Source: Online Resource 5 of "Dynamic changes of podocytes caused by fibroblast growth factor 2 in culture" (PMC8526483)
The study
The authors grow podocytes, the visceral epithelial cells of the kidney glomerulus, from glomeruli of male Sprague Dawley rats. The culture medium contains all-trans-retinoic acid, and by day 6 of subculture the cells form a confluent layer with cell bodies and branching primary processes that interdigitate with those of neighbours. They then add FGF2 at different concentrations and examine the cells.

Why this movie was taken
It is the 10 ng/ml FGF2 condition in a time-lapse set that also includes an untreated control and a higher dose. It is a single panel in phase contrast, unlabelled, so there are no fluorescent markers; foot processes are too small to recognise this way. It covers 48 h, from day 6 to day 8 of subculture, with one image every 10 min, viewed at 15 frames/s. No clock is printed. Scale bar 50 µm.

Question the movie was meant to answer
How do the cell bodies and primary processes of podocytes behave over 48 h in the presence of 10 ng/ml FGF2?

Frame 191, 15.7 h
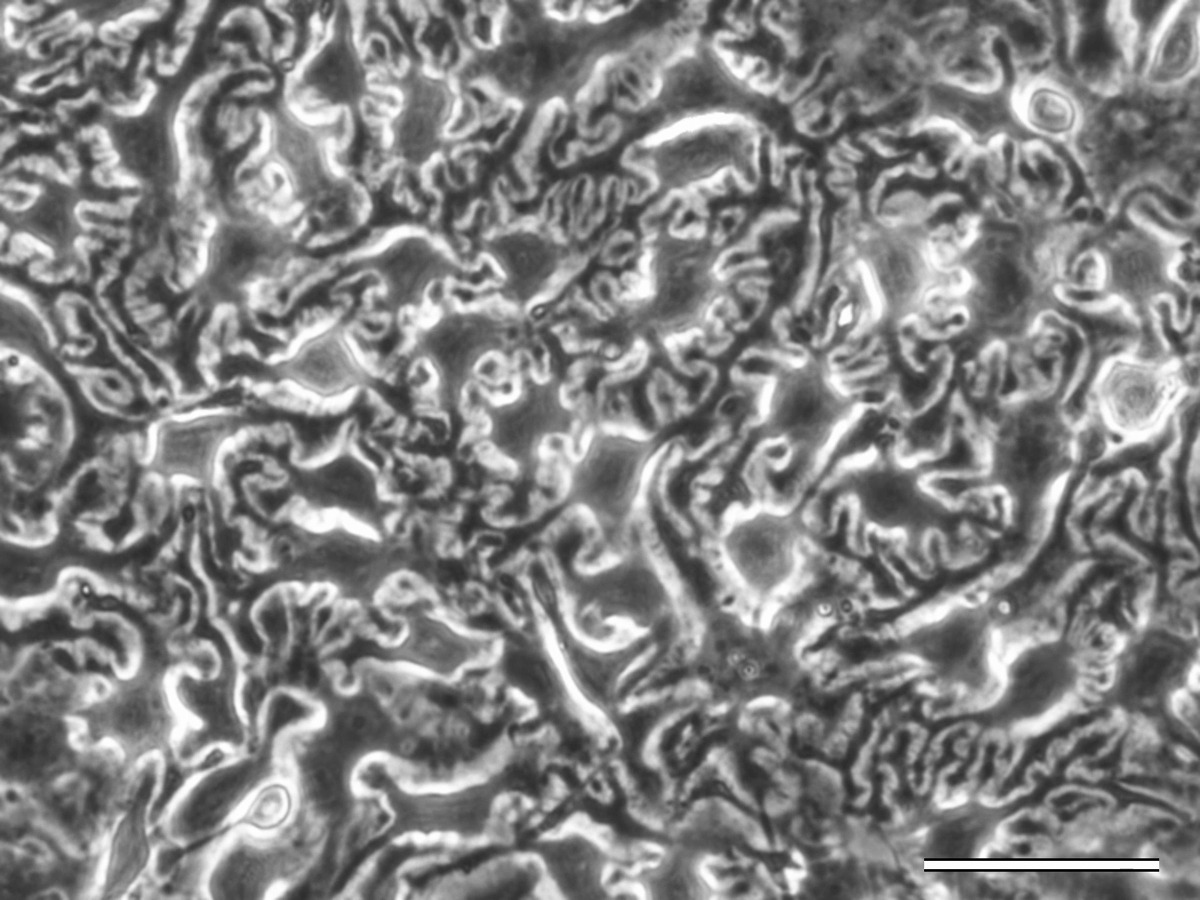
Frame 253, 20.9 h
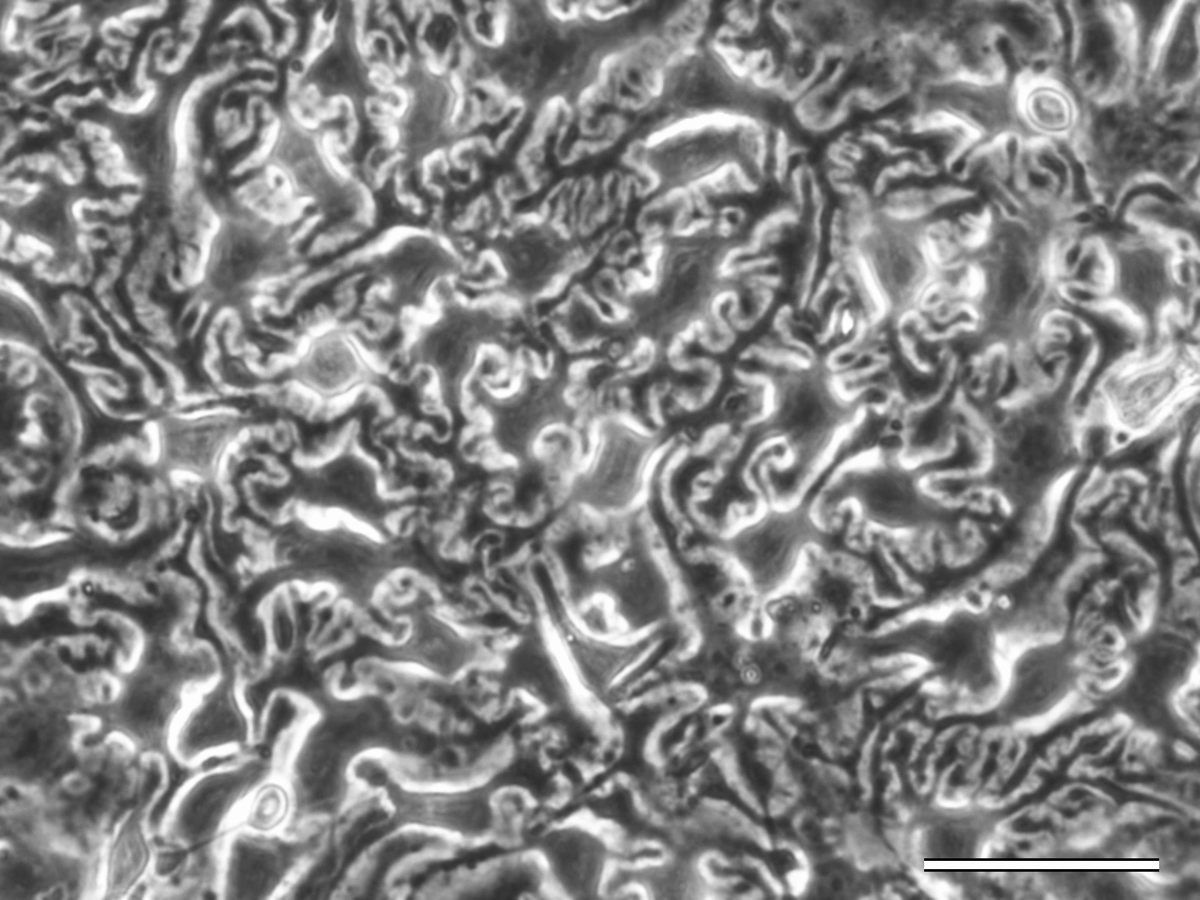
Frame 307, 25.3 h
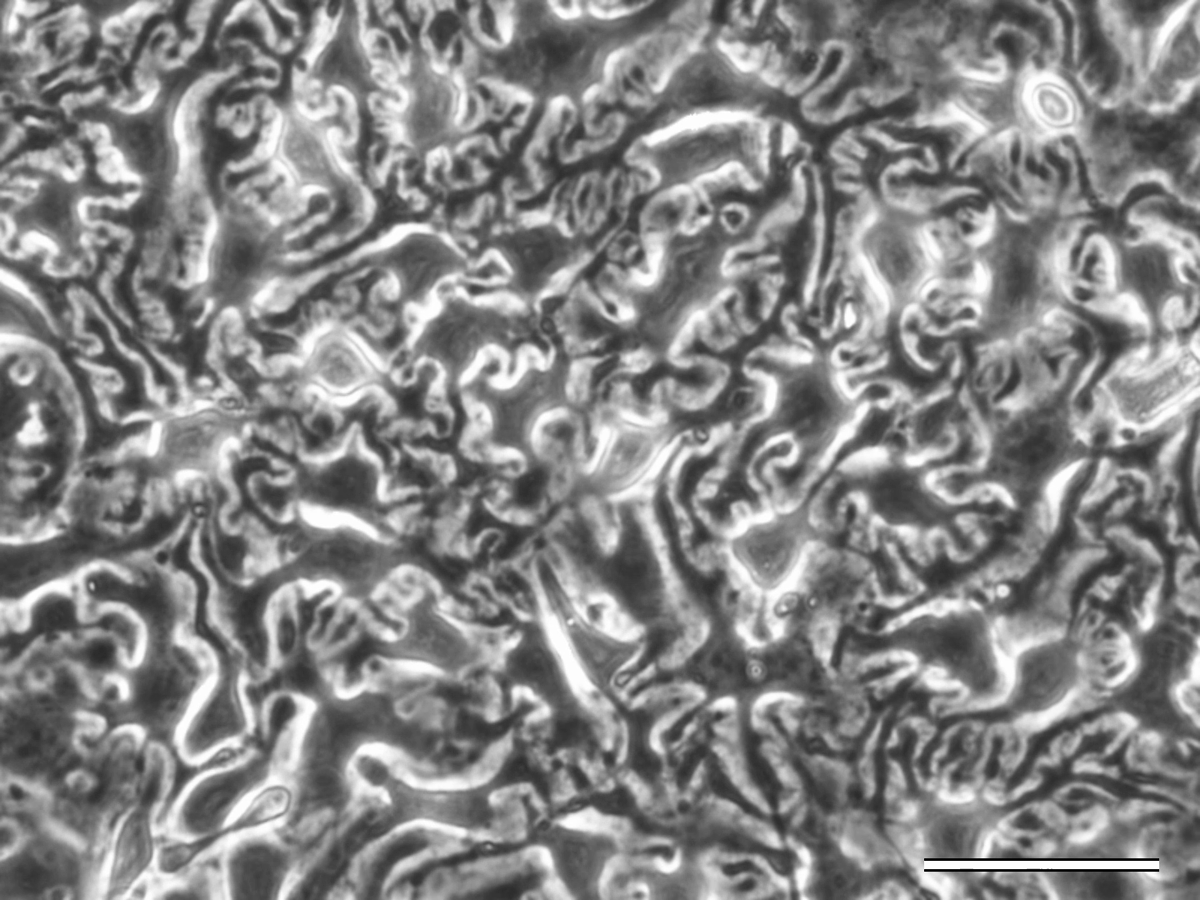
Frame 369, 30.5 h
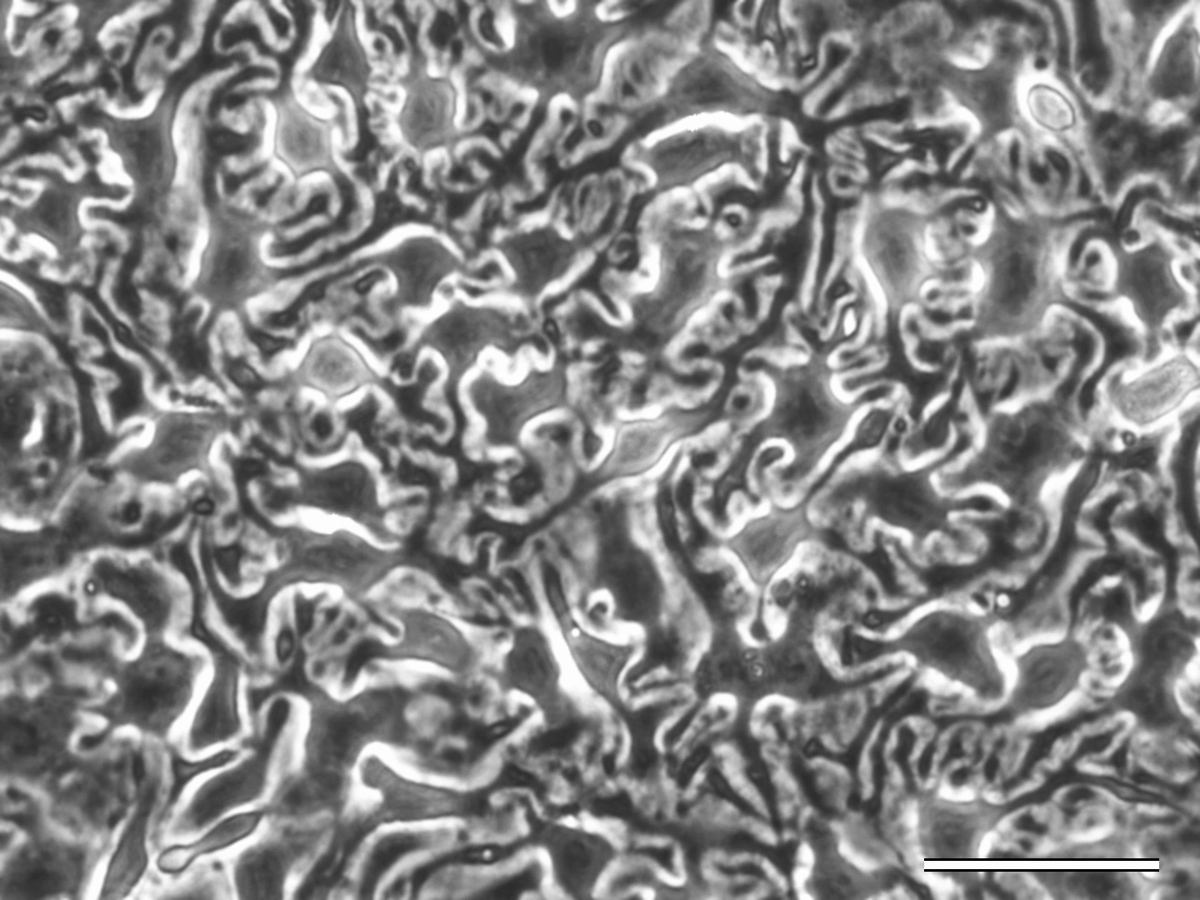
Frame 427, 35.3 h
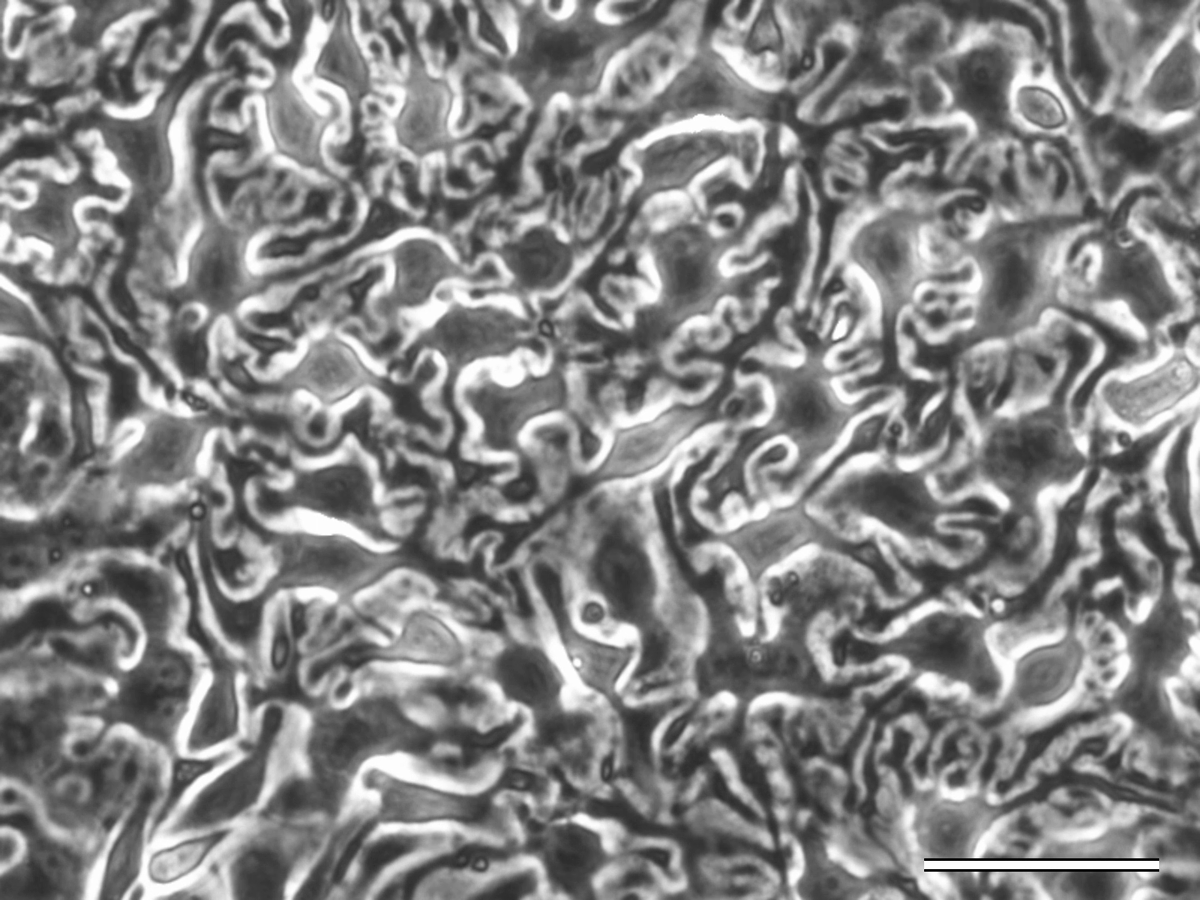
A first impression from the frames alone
A fan of interdigitating fingers becomes a lattice, then disappears and leaves an enclosed island. Seen: an irregular comb sharpens by about 13.7 h into a clear fan of separate fingers around one hub and stays fan-like until about 25 h. By 26-31 h the gaps between fingers are small closed cells, so the fan looks like a net. By 37 h the net has faded to a smooth patch. An eye-shaped ringed island is left in the outermost finger and keeps its place from about 29-30 h to 48 h. Established: cell borders can simplify by retraction of a finger or by fusion or pinching of neighbouring folds. Inference: here the fingers seem to join sideways and enclose pockets, so folds may be lost by a change of topology rather than by simple withdrawal. The notes count lost folds at another comb but do not describe this route. It could be a general way interdigitation is lost.

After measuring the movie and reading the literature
Podocyte finger fan fades; most pockets predate it
A fan of interlocking kidney-cell fingers loses its detail over two days with FGF2, but two of its three dark pockets were already closed at the start and the third closes only for a time, so the movie does not show that fingers are lost by joining sideways.

Podocytes in this culture interlock through branching primary processes, and FGF2 makes them lose that interlocking. The first reader proposed that one fan is lost by an unusual route: fingers join sideways at 26-31 h, close the gaps into a net, and leave an island. The decisive test, membrane labels or a focus series, cannot be run on this unlabelled movie. What can be tested is when the dark compartments become cut off from the hub.

The fan, its fading and the ringed eye are real. The claimed order is mostly wrong. Of three compartments, two are already separated from the hub by bright barriers in every image before 26 h, 156 of 156 for each, and the barriers are no higher in kind at 28-32 h. The third counts against a simple rejection. It is open in 49 of 49 images during the first 8 h, becomes optically closed at about 16-22 h, and is mostly open again at 44-48 h. So some narrowing does occur, but earlier than proposed, in one compartment, and it reverses. A permanently joined membrane would not be expected to reopen; a narrow neck covered by halo or by an overlapping process could.

The fan is lost later, after about 33 h. The contents of the pockets lighten, local contrast drops from about 28 to 21, and the patch ends mottled rather than smooth. Whether the fingers withdraw or flatten could not be seen, because their ends could not be followed.

The eye is the shrunken remnant of an oval bay. That bay is sharp by about 16-17 h, halves in area by 24 h and gains a bright core from about 31 h. An enclosed spot was already present there at 0-4 h, so a single pinching event is not established.

An acquisition step at 26.2 h raises contrast in the whole field and may have helped stills look net-like from then on, although local fan contrast does not jump.

In other movies, one comb at 40 ng/ml fades in a similar way by eye. Closure was not measured there, and the whole-field pocket count is too crude to compare doses.

The source paper already states that processes branch less in this movie; none of its figures or supplements shows this fan or a route of fold loss. EM of FGF-2-treated rats shows retraction and broadening. The best account is ordinary simplification of a largely pre-existing mesh, about 0.65, for this fan only. The proposed topological route is not supported.

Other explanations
1. Sideways joining that encloses pockets and so removes folds. For: 1 of 3 compartments goes from open to optically closed at about 16-22 h, and the eye mouth looks open at 14-15 h and closed at 17-18 h. Against: 2 of 3 were closed before any loss; the third mostly reopens by 44-48 h, unlike a joined membrane; the timing is not 26-31 h. About 0.12 for any true joining here.
2. Overlap of layers or widening halos that bridge a narrow neck without joining. For: nephrin lines run under as well as between processes in controls; processes lie over one another in scanning EM; the third compartment reopens. Against: at 40 ng/ml for 48 h the lines are only between processes; no focus series. About 0.5 as a contributor.
3. Acquisition step at 26.2 h making stills crisper. For: frame 318 step. Against: no local jump and closed pockets exist before it. About 0.2 as a contributor to the dating only.
4. Eye is a pinched-off fragment. Against: enclosed spot already at 0-4 h, ownership unknown. About 0.15.
5. Eye is a thick tip, vesicle or debris with reversed phase contrast. For: gradual core inside an existing dark oval. About 0.5, untested.

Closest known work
Nearest: PMC4264519 (opened passages). FGF-2 in rats; EM shows foot processes broadening and retracting, slits sealed by occluding junctions, and flattened projections fusing with the cell body. Same factor and same simplification; differs in being in vivo, fixed tissue and at foot-process scale.
PMC8526483 (source, opened): same cells and movie; reports less branching; gives no route for individual folds.
PMC4355681 (opened passages): normal 3D podocyte structure; no route of loss found.
PMC6050355 (opened passages): methods review; mentions effacement, no fold closure.
PMC8358871 (abstract only): slit pattern becomes linear in effacement.
Left as new: at most the temporary pinching of one compartment in one fan.

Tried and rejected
Whole-field pocket count: a phase-random null scored higher (437) than real images (52-102), so it cannot test the claim. First eye-core script crashed and was rerun. Core hits near x 163 are the adjacent bright border, not the eye. Eye barrier spikes at 33.7 and 39.6 h were treated as path switching. Fixed pocket boxes were replaced by tracked ones. The eye-fan gap was meant as an always-open control; it closed after 16 h, the result held in a wider window with tracking, and it is reported as evidence against my first reading. Finger tips were not tracked. Literature searches gave no report of podocyte folds closing into islands.

